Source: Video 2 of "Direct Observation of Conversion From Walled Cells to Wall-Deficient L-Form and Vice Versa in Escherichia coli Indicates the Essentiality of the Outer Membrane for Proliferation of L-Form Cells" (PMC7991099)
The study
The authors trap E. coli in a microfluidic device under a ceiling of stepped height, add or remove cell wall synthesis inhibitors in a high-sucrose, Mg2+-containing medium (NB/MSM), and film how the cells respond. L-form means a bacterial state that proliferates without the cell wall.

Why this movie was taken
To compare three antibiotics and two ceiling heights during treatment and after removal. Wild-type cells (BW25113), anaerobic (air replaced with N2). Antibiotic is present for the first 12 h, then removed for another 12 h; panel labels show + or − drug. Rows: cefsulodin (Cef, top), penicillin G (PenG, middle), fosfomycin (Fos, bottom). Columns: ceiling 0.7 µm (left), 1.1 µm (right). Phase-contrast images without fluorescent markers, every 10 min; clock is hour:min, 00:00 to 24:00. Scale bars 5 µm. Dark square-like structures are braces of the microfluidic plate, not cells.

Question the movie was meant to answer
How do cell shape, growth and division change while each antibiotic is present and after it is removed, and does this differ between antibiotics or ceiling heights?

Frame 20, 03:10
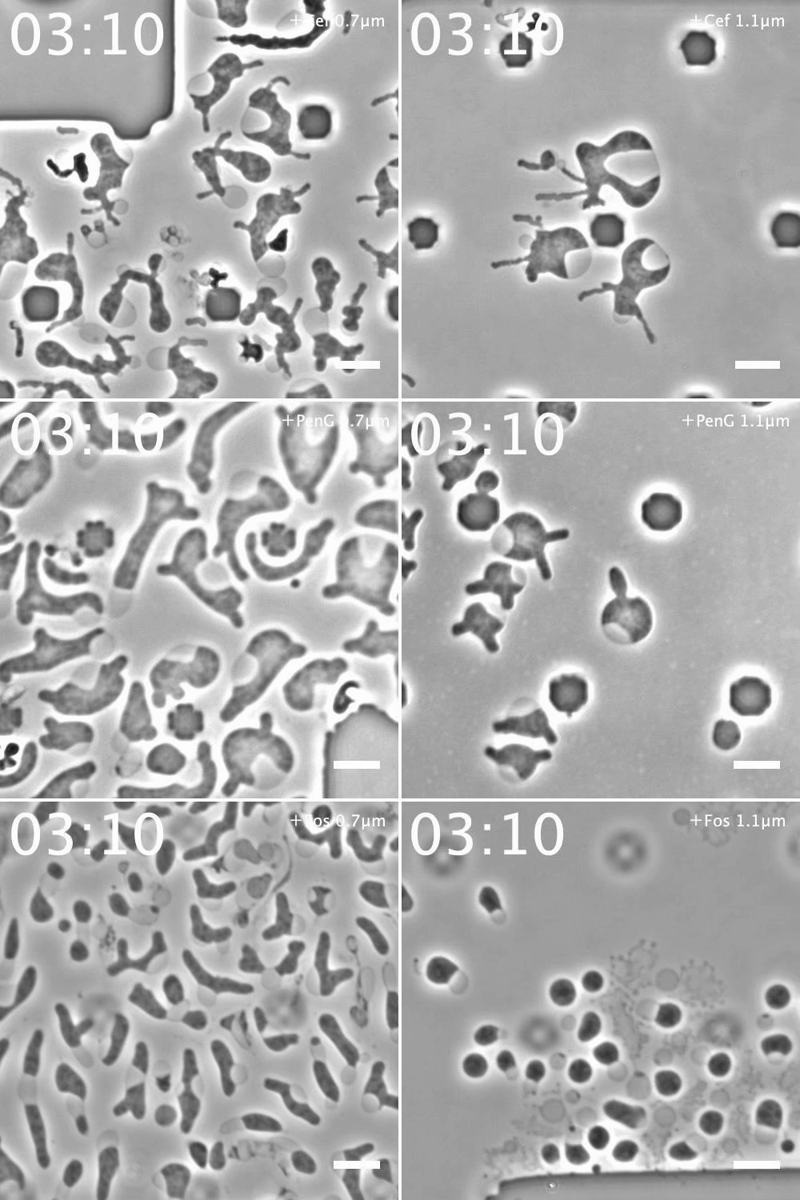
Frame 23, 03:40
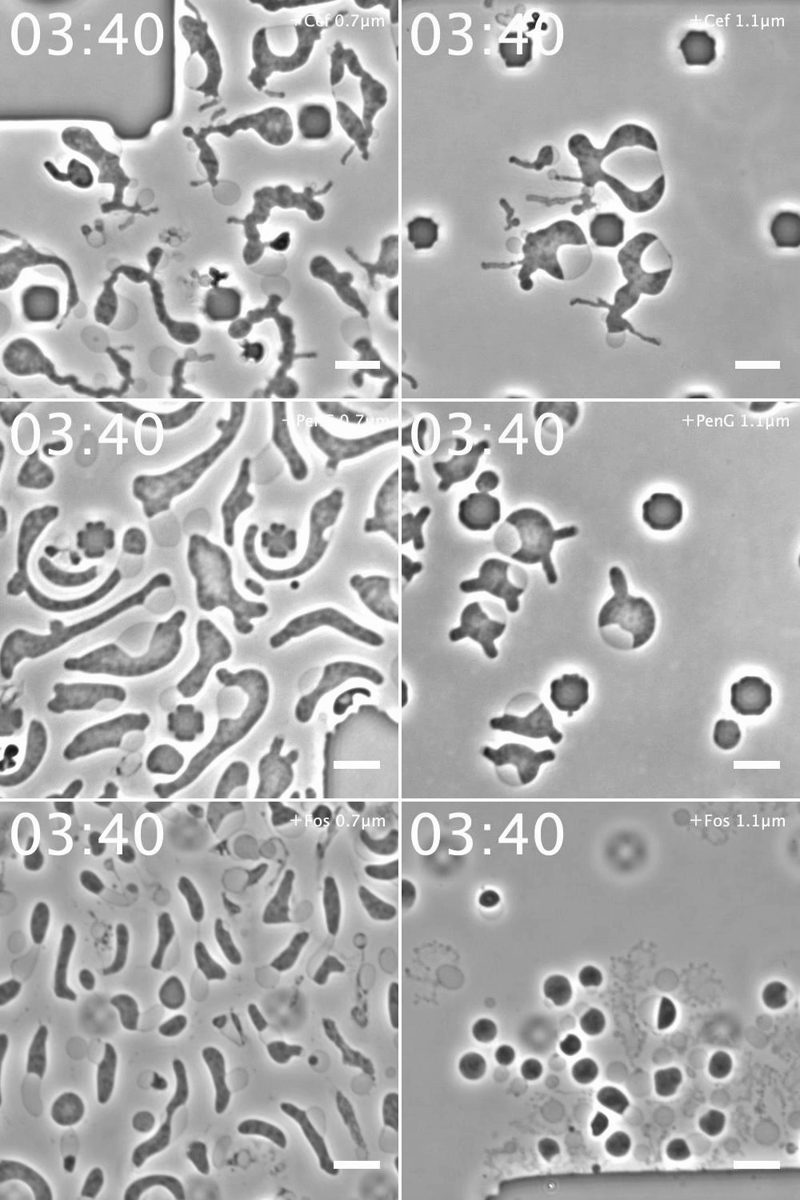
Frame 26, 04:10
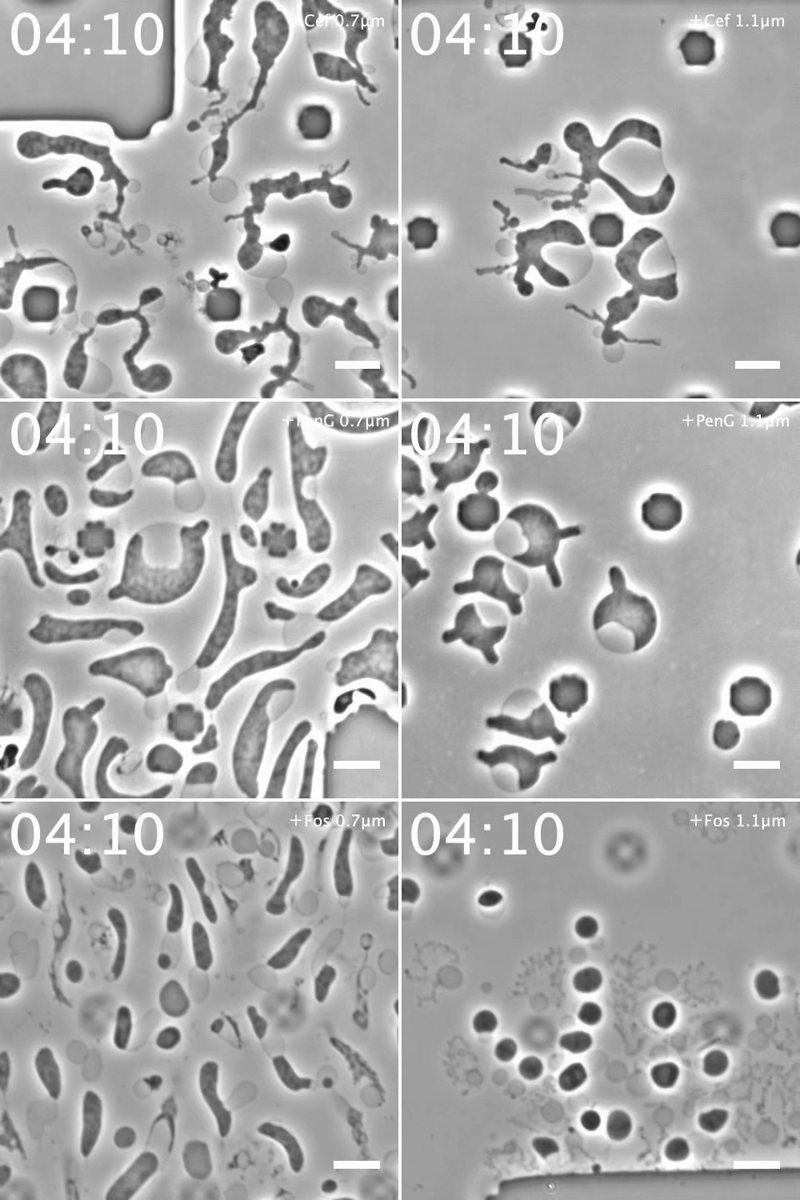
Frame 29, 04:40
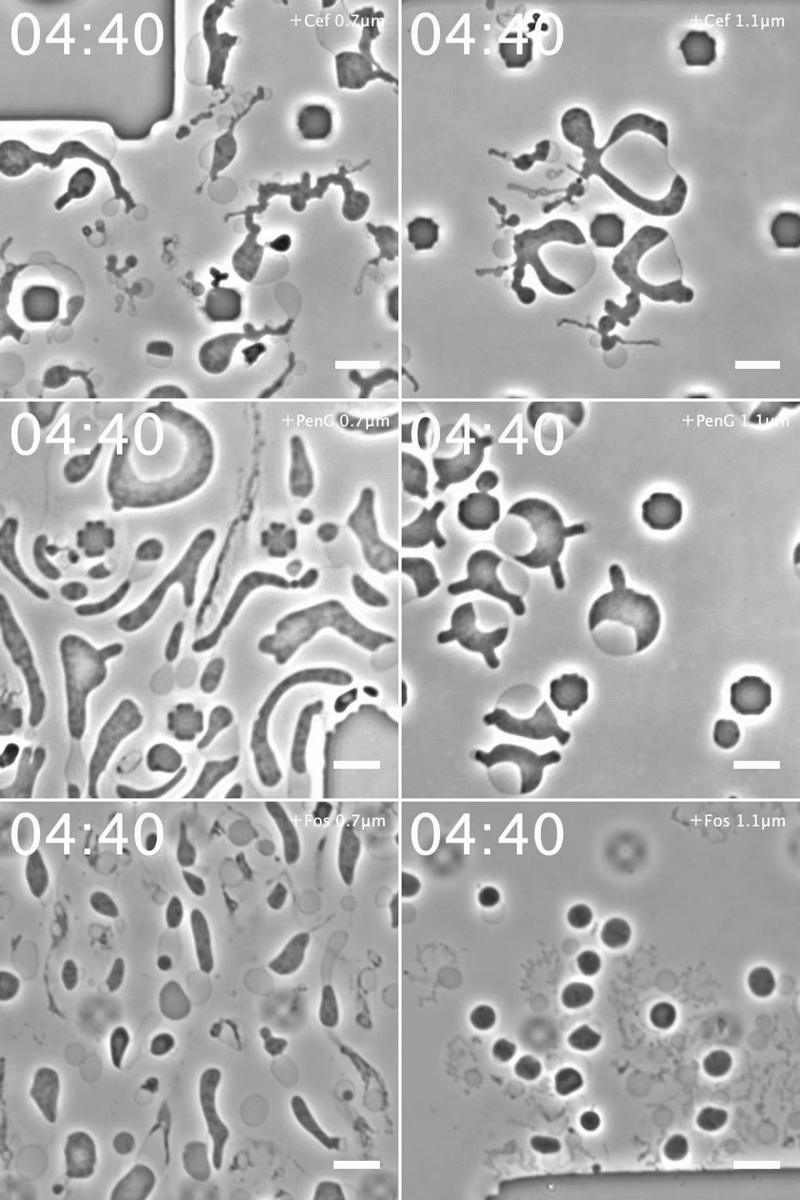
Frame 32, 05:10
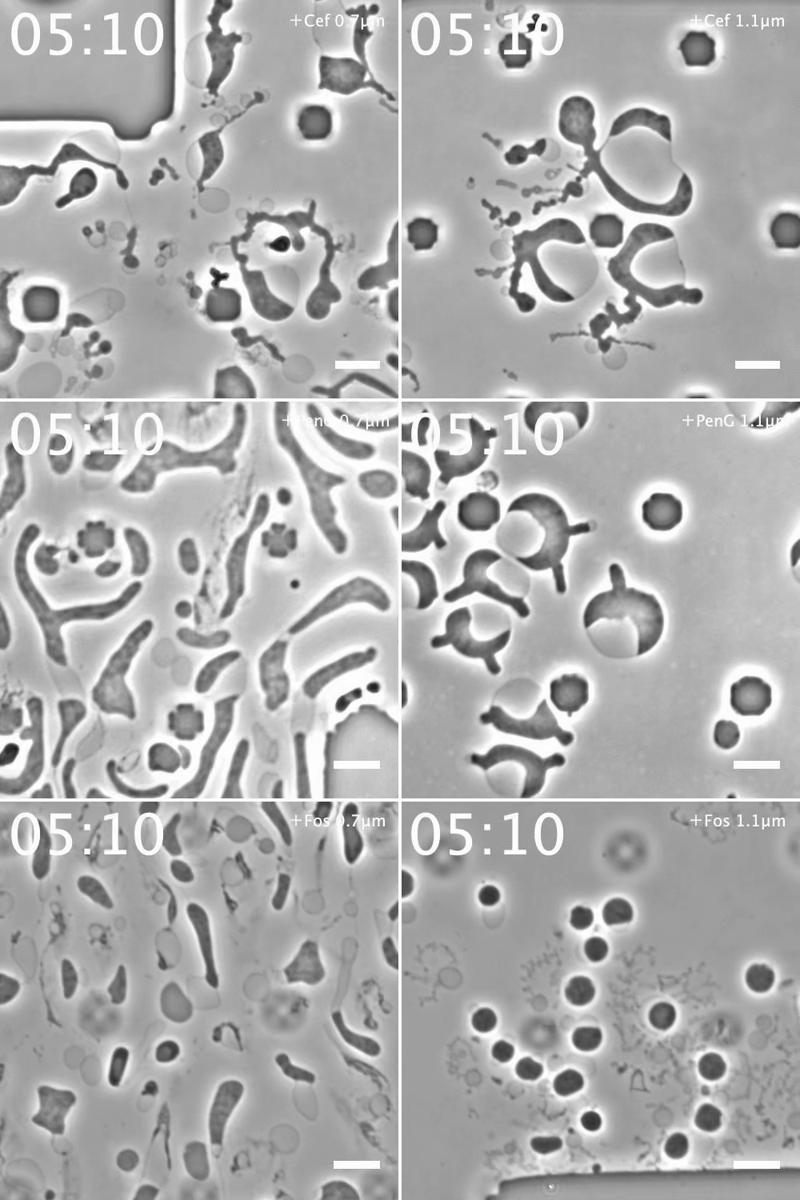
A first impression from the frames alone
Cells under the low ceiling may shed their pale periplasm-like sacs by scission, while 1.1 µm cells stay tied to them. Seen: at 0.7 µm, free pale discs and empty sacs lie between cells from about 03:20, including one between dark bodies at 06:10-06:20. By 09:30 most dark bodies there have little or no sac. At 1.1 µm the sacs stay attached and grow until each is wider than its cytoplasm. Only the 0.7 µm population later divides visibly. Inference: the low ceiling may aid recovery because scission discards surplus outer membrane and periplasm and restores close contact between the two membranes. This is more specific than 'small pieces recover better'. Some pale discs may simply be ghosts of lysed cells.

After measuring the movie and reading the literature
Squeezed wall-less bacteria can lose pale sacs
Under a very low ceiling, a few penicillin-treated, wall-less E. coli were seen to lose pale, apparently periplasm-filled sacs that stayed intact, while most cells under a higher ceiling kept theirs; whether losing the sac helps a cell recover was not tested, and sac-bearing cells in other conditions can divide.

The idea that shedding sacs helps cells recover could not be tested: no cell at 0.7 µm could be followed from sac loss to division, there is no membrane marker, and the two heights differ in crowding and motion. What can be checked is whether sacs come off.

E. coli has two membranes. When penicillin stops wall synthesis in sucrose medium, the outer one can balloon away from the cytoplasm, leaving a pale sac. Under the 0.7 µm ceiling I marked seven clear attached sacs beside 33 dark bodies at 04:00, three beside 27 at 05:30, one beside 21 at 07:30, and none at 09:30 or 12:00 (0/20 and 0/27). Pale free discs lie between the cells. Three detachments were followed. In Video_1 a sac shared by two cytoplasmic bodies tapers to a thread, separates from one and survives, and a second sac comes off nearby. In the main movie a sac at a cell tip becomes free and keeps its pale level from 04:10 to 07:30. At 1.1 µm, seven Video_1 cells keep a sac at 12:00, though two edge cells show none, and the sac fills 0.72 and 0.78 of two measured cells.

Several results cut against a simple story. Seventeen of 18 free-disc sightings were not traced to their origin. Darker droplets probably hold cytoplasm, and a sac can outlive its lysed cell. Dark area fell from 272 to 98 µm² before 09:30, so selective loss may explain part of the decline. Low-ceiling cells shift strongly between frames while 1.1 µm cells hardly move, so height is not isolated as the cause.

On recovery the evidence is mixed. One sac-free body at 0.7 µm broke up into dividing cells. Sac-bearing cells stayed undivided in PenG and Fos at 1.1 µm and in some mutant cells. Yet at least four large sac-bearing cefsulodin bodies, at least two lpp-delta-K58 cells and some delta-pal cells divided their cytoplasm with sacs in place. Sac loss is not strictly required in those conditions; for wild-type PenG cells the question stays open.

The paper reports the height effect and speculates about membranes pushed together; I found no sac shedding in its text, or in Figures 1 and 2. Recovering Vibrio cholerae spheroplasts extrude excess periplasm as vesicles. What is left as new is a similar loss in E. coli during penicillin, under a low ceiling: a small, ordinary-sized addition with cause and role untested.

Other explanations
1. Free discs are lysis ghosts. For: 17 of 18 disc sightings were not traced to their start; grey droplets probably hold cytoplasm and small bodies fade at 05:00-05:30; a lysed sac-bearing cell leaves an empty sac at 1.1 µm. Against: three followed detachments without a dark stage; two lysed cells became strings. Sole cause about 15%; source of a substantial share about 50%.
2. Selective loss: sac-rich cells lyse or drift away. For: dark area falls from 272 to 98 µm² between 04:00 and 09:30, then is 146 µm² at 12:00, and cells are not tracked. Contributes to the decline, about 50%; compatible with scission.
3. Sacs flattened or hidden by halos at 0.7 µm. For: low contrast. Against: such sacs are visible in the same panel at 04:00-05:30. About 10% as main cause.
4. Recovery at low ceiling comes from both membranes being pushed together (authors' speculation), from deformation or from fragmentation. Needs no sac loss; at least as good as the shedding idea.
5. Crowding and shear from neighbours rather than height. Consistent with the overlap difference; not separable here.

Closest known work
PMC10602287 (opened, passages only): recovering Vibrio cholerae spheroplasts engulf excess periplasm and extrude it as vesicles before elongating, with bifunctional peptidoglycan synthases essential. Same: excess periplasm is discarded as vesicles. Differs: there it follows removal of the trigger and leads to rods; here it happens during penicillin, under confinement, in three followed events, with no link to recovery shown. What is left as new is that setting and timing in E. coli L-forms.
PMC7991099 (source, opened): same cells and height effect; no sac shedding described.
PMC7969528, outer membrane vesicle review, and PMC6642908, enlarged Deinococcus spheroplasts (both search results only, a check, not opened): general background; shedding of such large sacs not checked.

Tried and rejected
Grey level alone to tell sacs from ghosts: halos shift attached sacs by tens of levels, so only the darker droplets separate. Video_5 as a repeat: same field as Video_1. Following sac-losing cells to division at 0.7 µm: they move too far in 10 min. First body count (49-54 per frame) included clock digits and debris; replaced by a check. A stricter claim that sacs never separate at 1.1 µm: not kept, since a free fragment and leftover sacs occur there.

